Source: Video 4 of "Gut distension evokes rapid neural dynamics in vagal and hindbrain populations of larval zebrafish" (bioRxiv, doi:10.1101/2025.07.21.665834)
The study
The authors deliver nanolitre volumes of fluid into the gut of awake, agarose-embedded larval zebrafish through a fine needle passed through the mouth (microgavage), while recording neurons by two-photon calcium imaging.

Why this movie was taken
It is the hindbrain recording with a nutrient-free fluid, used to stretch the gut. It opens with a setup diagram (dorsal side up; two-photon objective, gavage needle, prism, infrared light and camera). Then, left: dorsal hindbrain of an 8 dpf Tg(elavl3:H2B-GCaMP8m) larva, with a nuclear calcium indicator (brighter when calcium rises). Right: fluorescence traces of seven numbered, circled neurons, coloured by the authors' classes: grey non-responsive, blue suppressed, red activated. Red vertical bars mark injections. Protocol: 5 min baseline, then five 2 nL pulses of E3 medium ("water"), 2 min apart. Methods: about 1.3 Hz, hindbrain field 267.3 µm wide. Playback speed, clock and scale bar are not given.

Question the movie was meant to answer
Does activity of dorsal hindbrain neurons change when fluid is injected into the gut, and if so, in which cells, when and how?

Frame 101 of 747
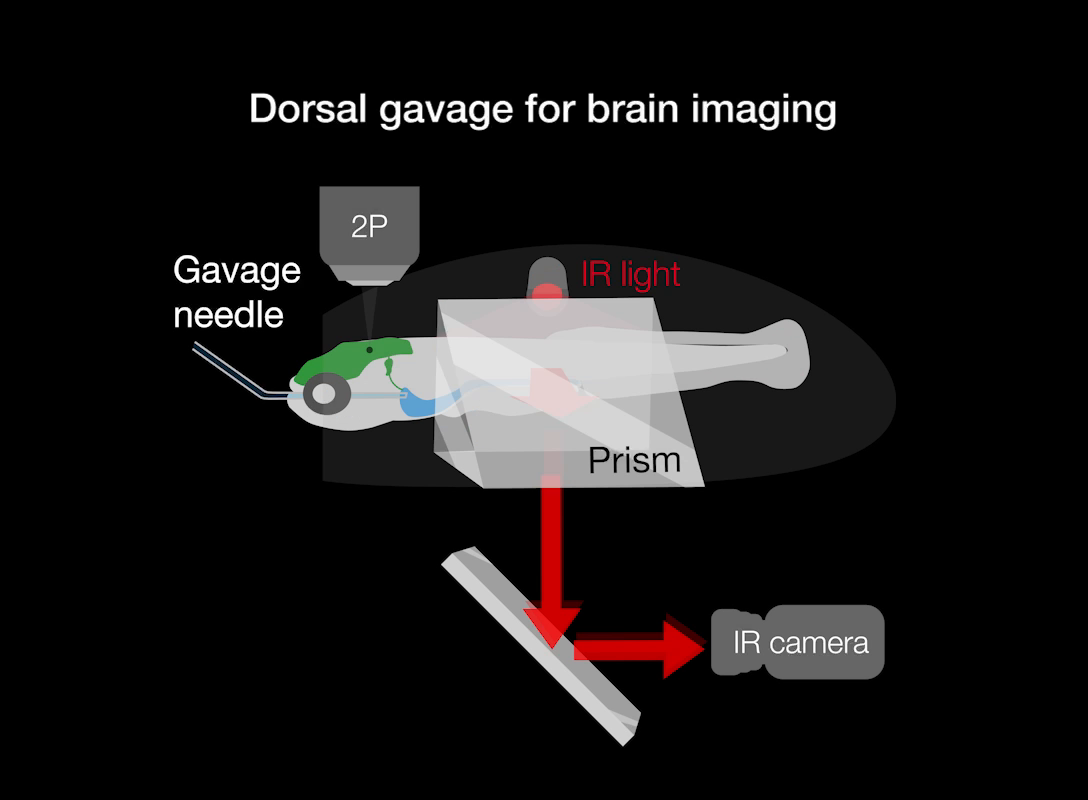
The system is the larval gut-brain circuit, shown here only as a diagram, so no neuron's activity can be read yet. A zebrafish larva has no stomach; swallowed material enters the intestinal bulb, the widened front of the gut, which is drawn with the needle's tip reaching it through the mouth. A thin process links this region to a small ganglion-like body below the hindbrain, presumably the vagal sensory (nodose) ganglion. In vertebrates generally, vagal sensory endings in the gut wall detect stretch, and enteroendocrine cells can signal luminal chemistry to vagal neurons. Vagal axons carry these signals to the dorsal hindbrain, where local excitatory and inhibitory circuits can help adjust swallowing, gut movement and feeding.

The two-photon objective is aimed at that dorsal hindbrain, while infrared light views the body. Because E3 lacks nutrients, each pulse should mainly distend the gut, although its low osmolarity, or touch in the mouth and oesophagus, could also drive neurons. Distension could excite some cells and suppress others, perhaps through inhibition. The nuclear GCaMP8m will report calcium in individual cell bodies, but it follows spiking slowly, and the roughly 1.3 Hz sampling further limits timing. Baseline activity and injection responses remain to be seen.

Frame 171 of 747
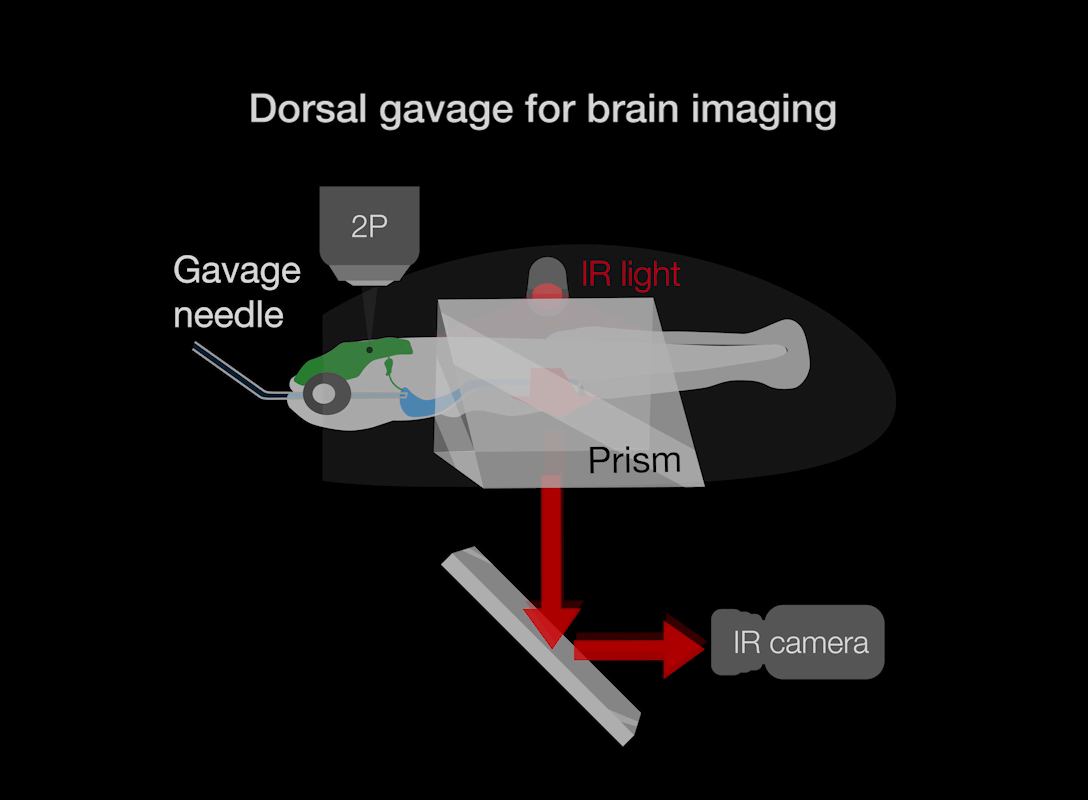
The larva's gut-brain circuit is still only drawn, and nothing in it changes: the intestinal bulb keeps the same outline and fill, and the ganglion-like body and hindbrain stay as they were. The whole diagram dims evenly at the end, which is an editing fade and not a fall in GCaMP signal. This stretch therefore says nothing yet about whether hindbrain neurons respond to gut filling.

The recording that follows should begin with the baseline, which matters because hindbrain neurons in awake larvae are often spontaneously active. A cell can only be called suppressed if it had ongoing activity to lose, and a rise counts as a response only if it recurs with the pulses and not at random.

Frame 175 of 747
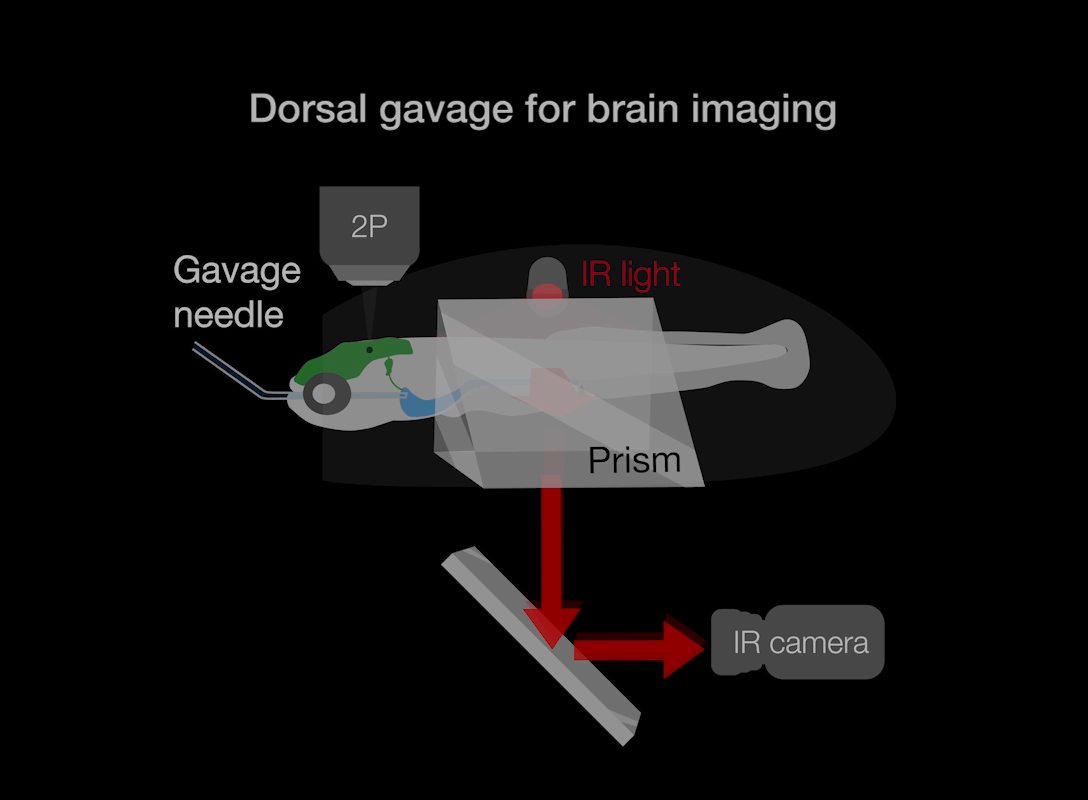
The larva's gut-brain pathway is unchanged here: the drawn intestinal bulb, ganglion-like body and hindbrain keep their shapes and connections while the whole diagram goes on fading out. No living neuron has been shown yet, so this interval neither supports nor weakens the idea that gut filling alters hindbrain activity.

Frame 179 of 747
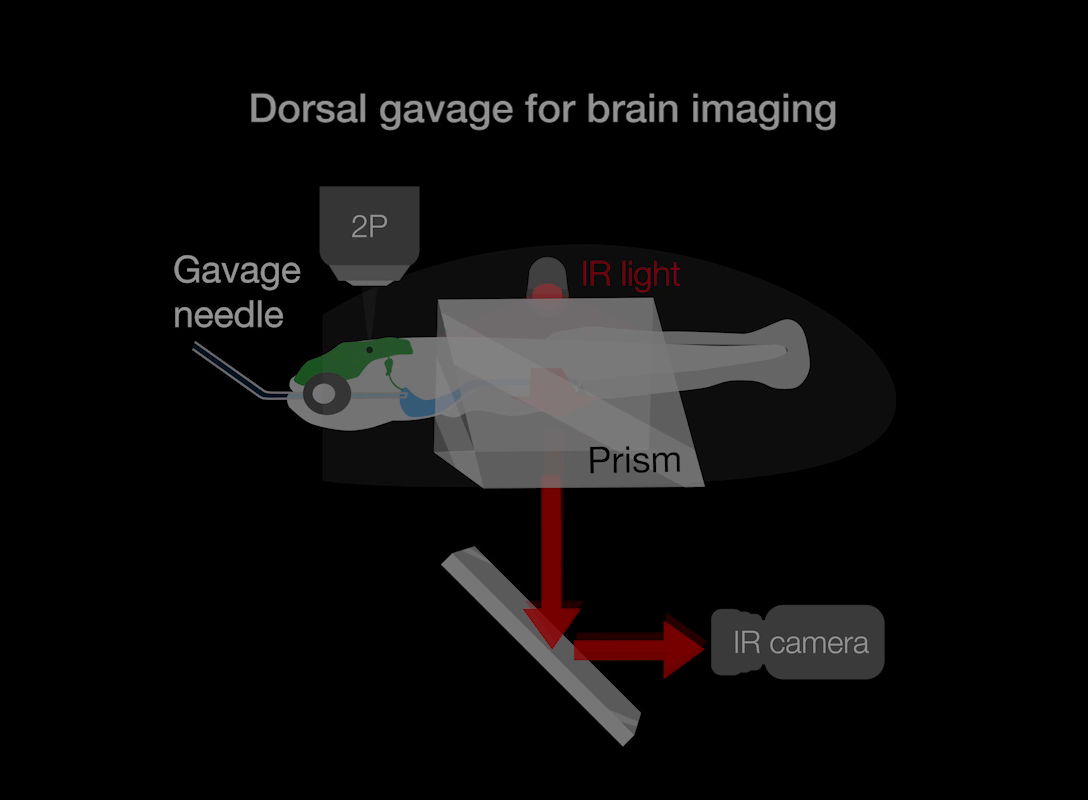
The larva's gut-brain circuit is still only a drawing, and nothing biological changes: the intestinal bulb, the ganglion-like body and the hindbrain keep their outlines and links as the whole diagram fades further. Because the drawn hindbrain dims together with the labels and optics, its dimming carries no information about calcium or neuronal activity. Whether gut filling excites, suppresses or leaves untouched any dorsal hindbrain neuron remains open until the recording itself appears.

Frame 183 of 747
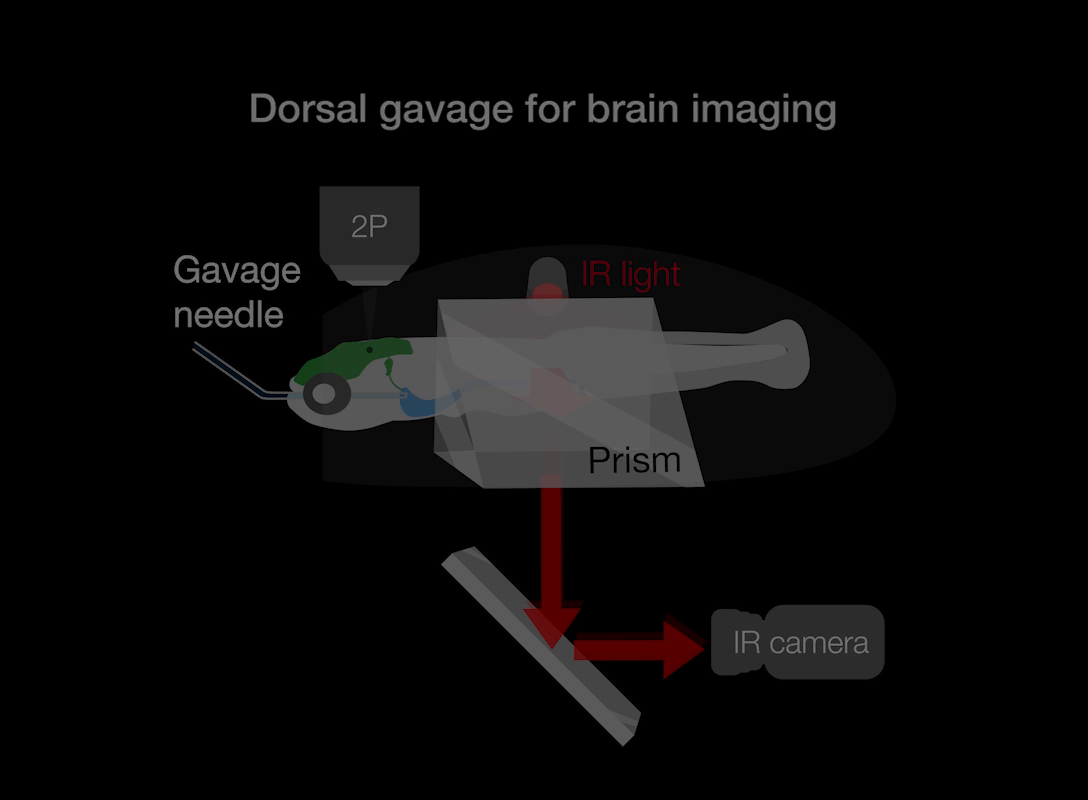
The larva's gut-brain circuit does nothing new over this interval: the drawn intestinal bulb, the ganglion-like body with its thin process, and the hindbrain all keep their form and connections while the diagram fades further. No living neuron is in view, so there is still no baseline calcium activity and no injection response to weigh, and the question of whether gut filling excites or suppresses dorsal hindbrain cells stays open.

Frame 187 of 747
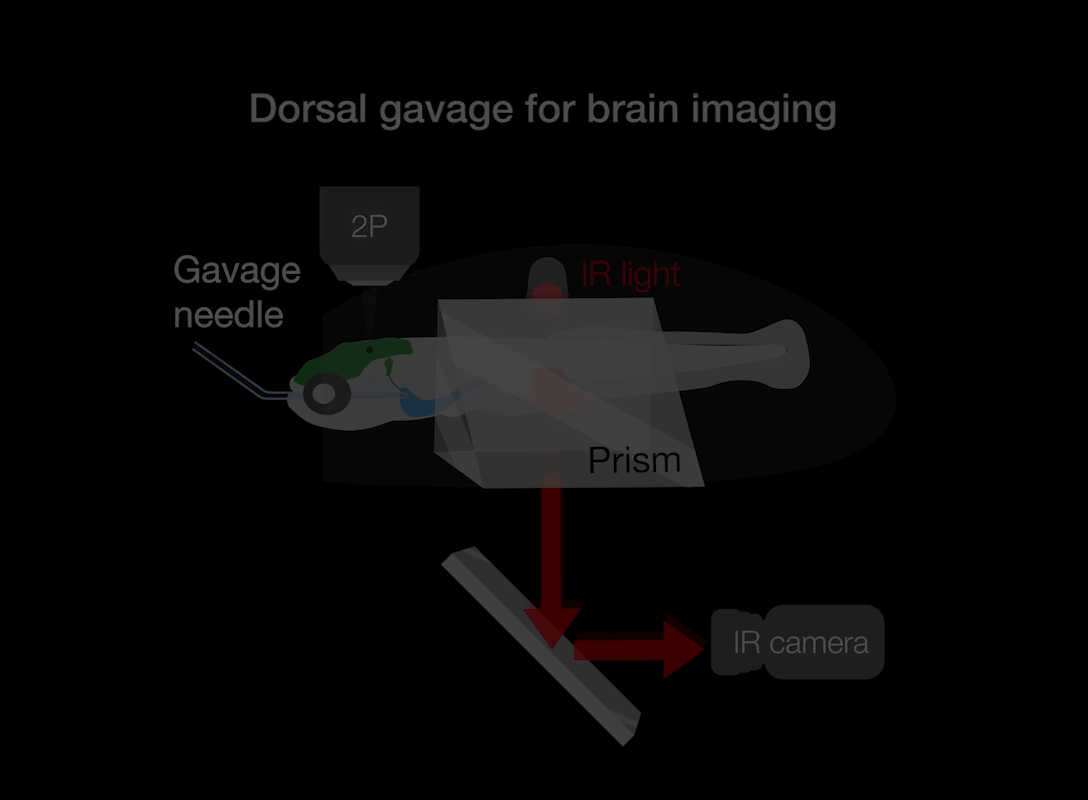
The larva's gut-brain circuit shows no biological change here: the drawn intestinal bulb, ganglion-like body and hindbrain keep their shapes and links while the whole diagram sinks further toward black. The fade dims anatomy, optics and lettering together, so it reports nothing about calcium. No recorded neuron is yet in view, and whether stretching the gut excites, suppresses or bypasses dorsal hindbrain cells remains untested.

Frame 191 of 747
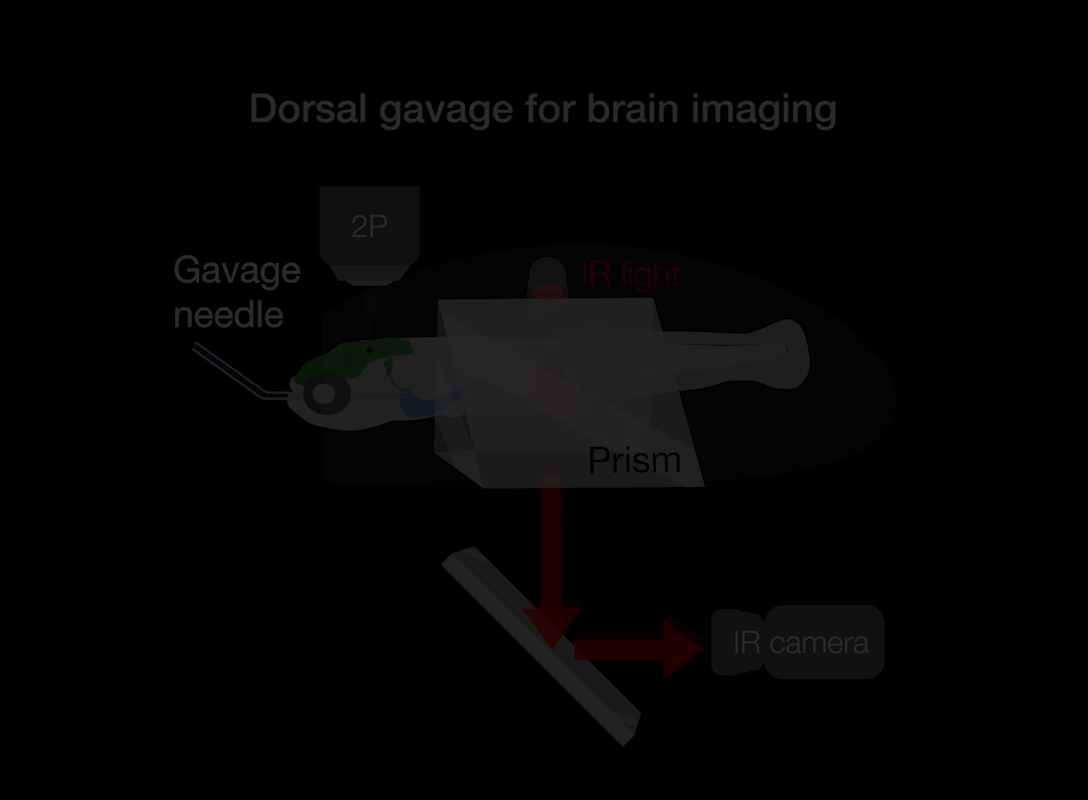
The larva's gut-brain circuit did not change over this interval: the drawn intestinal bulb, the ganglion-like body with its thin process, and the hindbrain keep the same form and connections as the diagram fades almost to black. No fluid enters the drawn gut and no recorded neuron is in view, so the fade says nothing about calcium, and there is still no evidence for or against a hindbrain response to gut stretch.

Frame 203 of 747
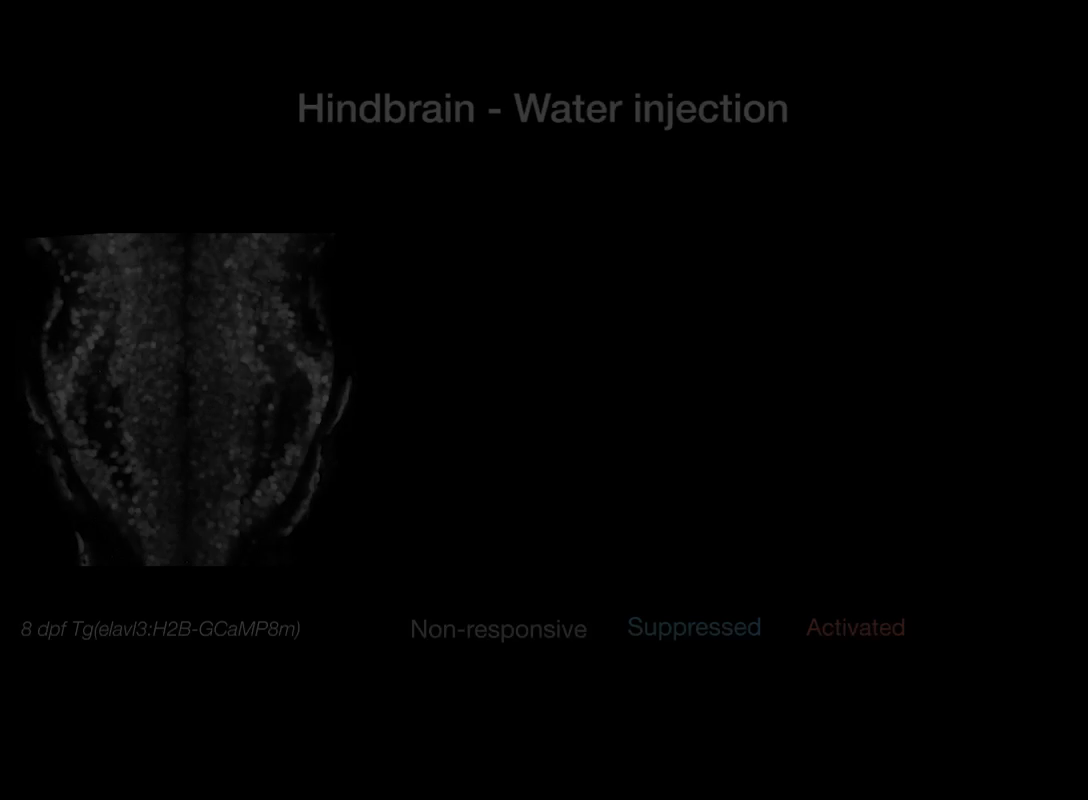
The living dorsal hindbrain now comes into view, replacing the diagram: hundreds of neurons whose nuclei carry H2B-GCaMP8m under the pan-neuronal elavl3 promoter. Neurons pack both sides of a dark midline, and the brain tapers at one end, presumably toward the spinal cord. On each side, a curved band of cell bodies borders a dark pocket. This is probably neuropil, where axons and dendrites meet: a nuclear indicator leaves such synaptic regions dark, so vagal axon terminals there would go unseen and only the cell bodies they influence can report.

In other fish, vagal sensory input enters the caudal hindbrain, so this field may include its targets, though the image alone cannot identify them. Some nuclei look brighter than others, but one dim, fading-in view cannot separate higher calcium from stronger indicator expression. No trace or injection mark is present yet, so neither baseline activity nor a gut response can be judged.

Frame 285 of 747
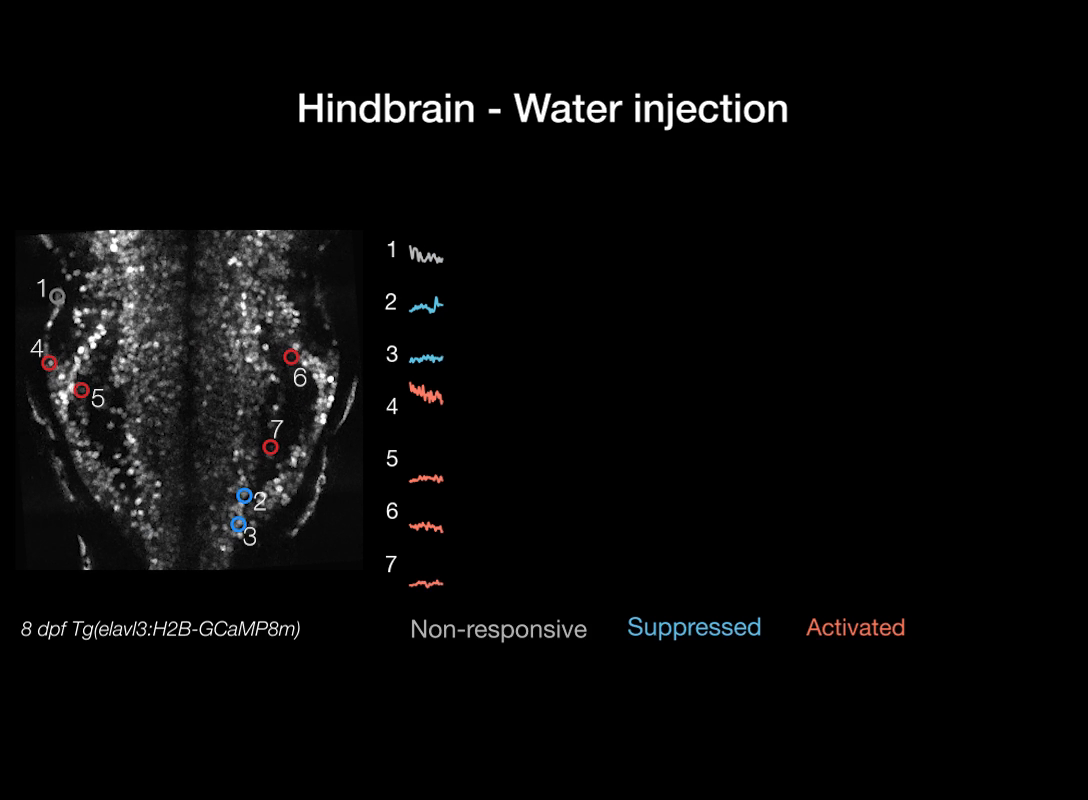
The dorsal hindbrain is now in its pre-injection baseline, and its neurons differ in resting activity before any fluid reaches the gut. No injection mark has appeared. Neurons 1 and 4 begin with higher, fluctuating GCaMP8m signals that drift down, while 5, 6 and 7 stay low and nearly flat. The decline could be nuclear calcium clearing after earlier firing, adaptation to the start of laser scanning, or some bleaching; it cannot be a gut response.

Neuron 2 gives one brief rise that neuron 3, its close neighbour toward the tapering end, does not share, so this looks like spontaneous activity in a single cell, though noise is possible. The authors' "suppressed" and "activated" labels anticipate later behaviour. Activated cells 5 to 7 lie in or beside the dark, probable neuropil on both sides, where they could receive vagal input. The sharper contrast between nuclei probably reflects a switch from an averaged image to single frames, not a hindbrain-wide calcium change.

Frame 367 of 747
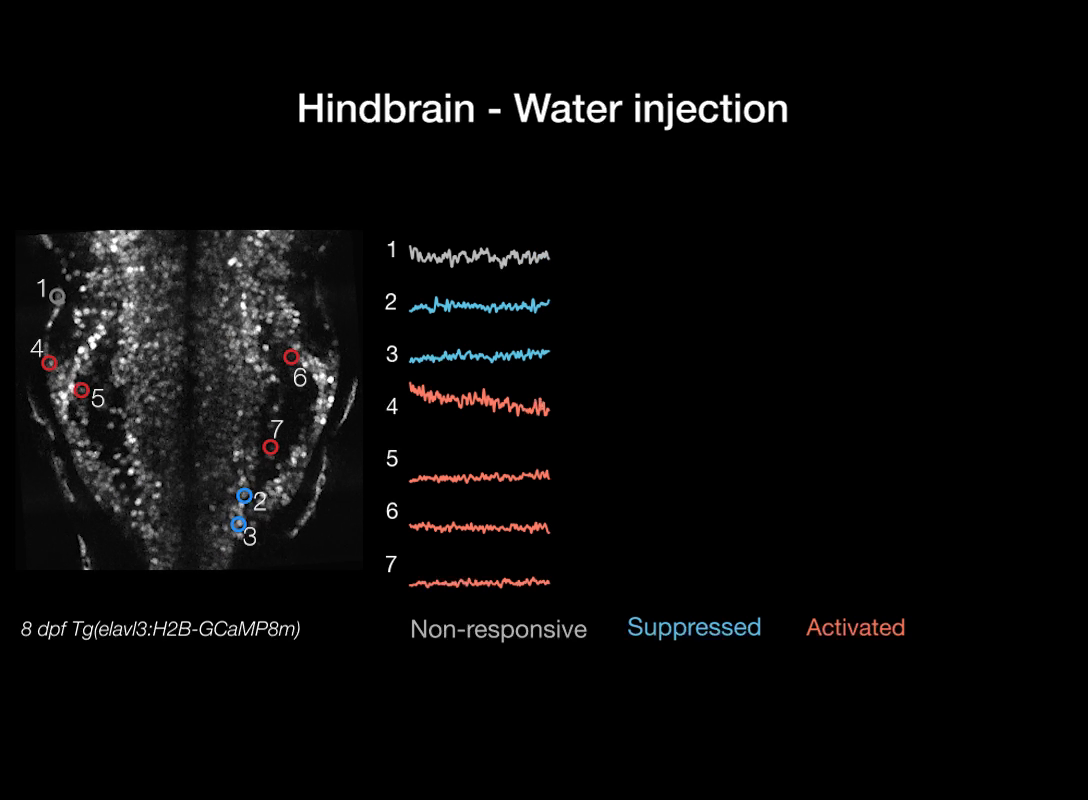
The hindbrain is still in its resting state: no injection has been marked, and none of the seven neurons makes a large, sustained calcium change. Neuron 4 keeps sinking slowly with jagged fluctuations, while neuron 3 and, slightly, neuron 5 creep up and 6 and 7 stay nearly level. Because these cells do not fall together, uniform bleaching or a field-wide adaptation to the laser explains neuron 4 poorly; slowly declining activity in that cell, or a small focal drift at the brain's lateral edge, is more likely. Neuron 1 does not keep drifting down, as the last note implied, but fluctuates around a steady level.

Neuron 2's early rise does not recur at that size, which fits an isolated spontaneous event. The flat traces of 2 and 3 need not mean silence: steady firing can hold nuclear calcium at a constant level, which inhibition could later lower. This quiet baseline should make any pulse-locked rise in 5 to 7 easy to recognise.

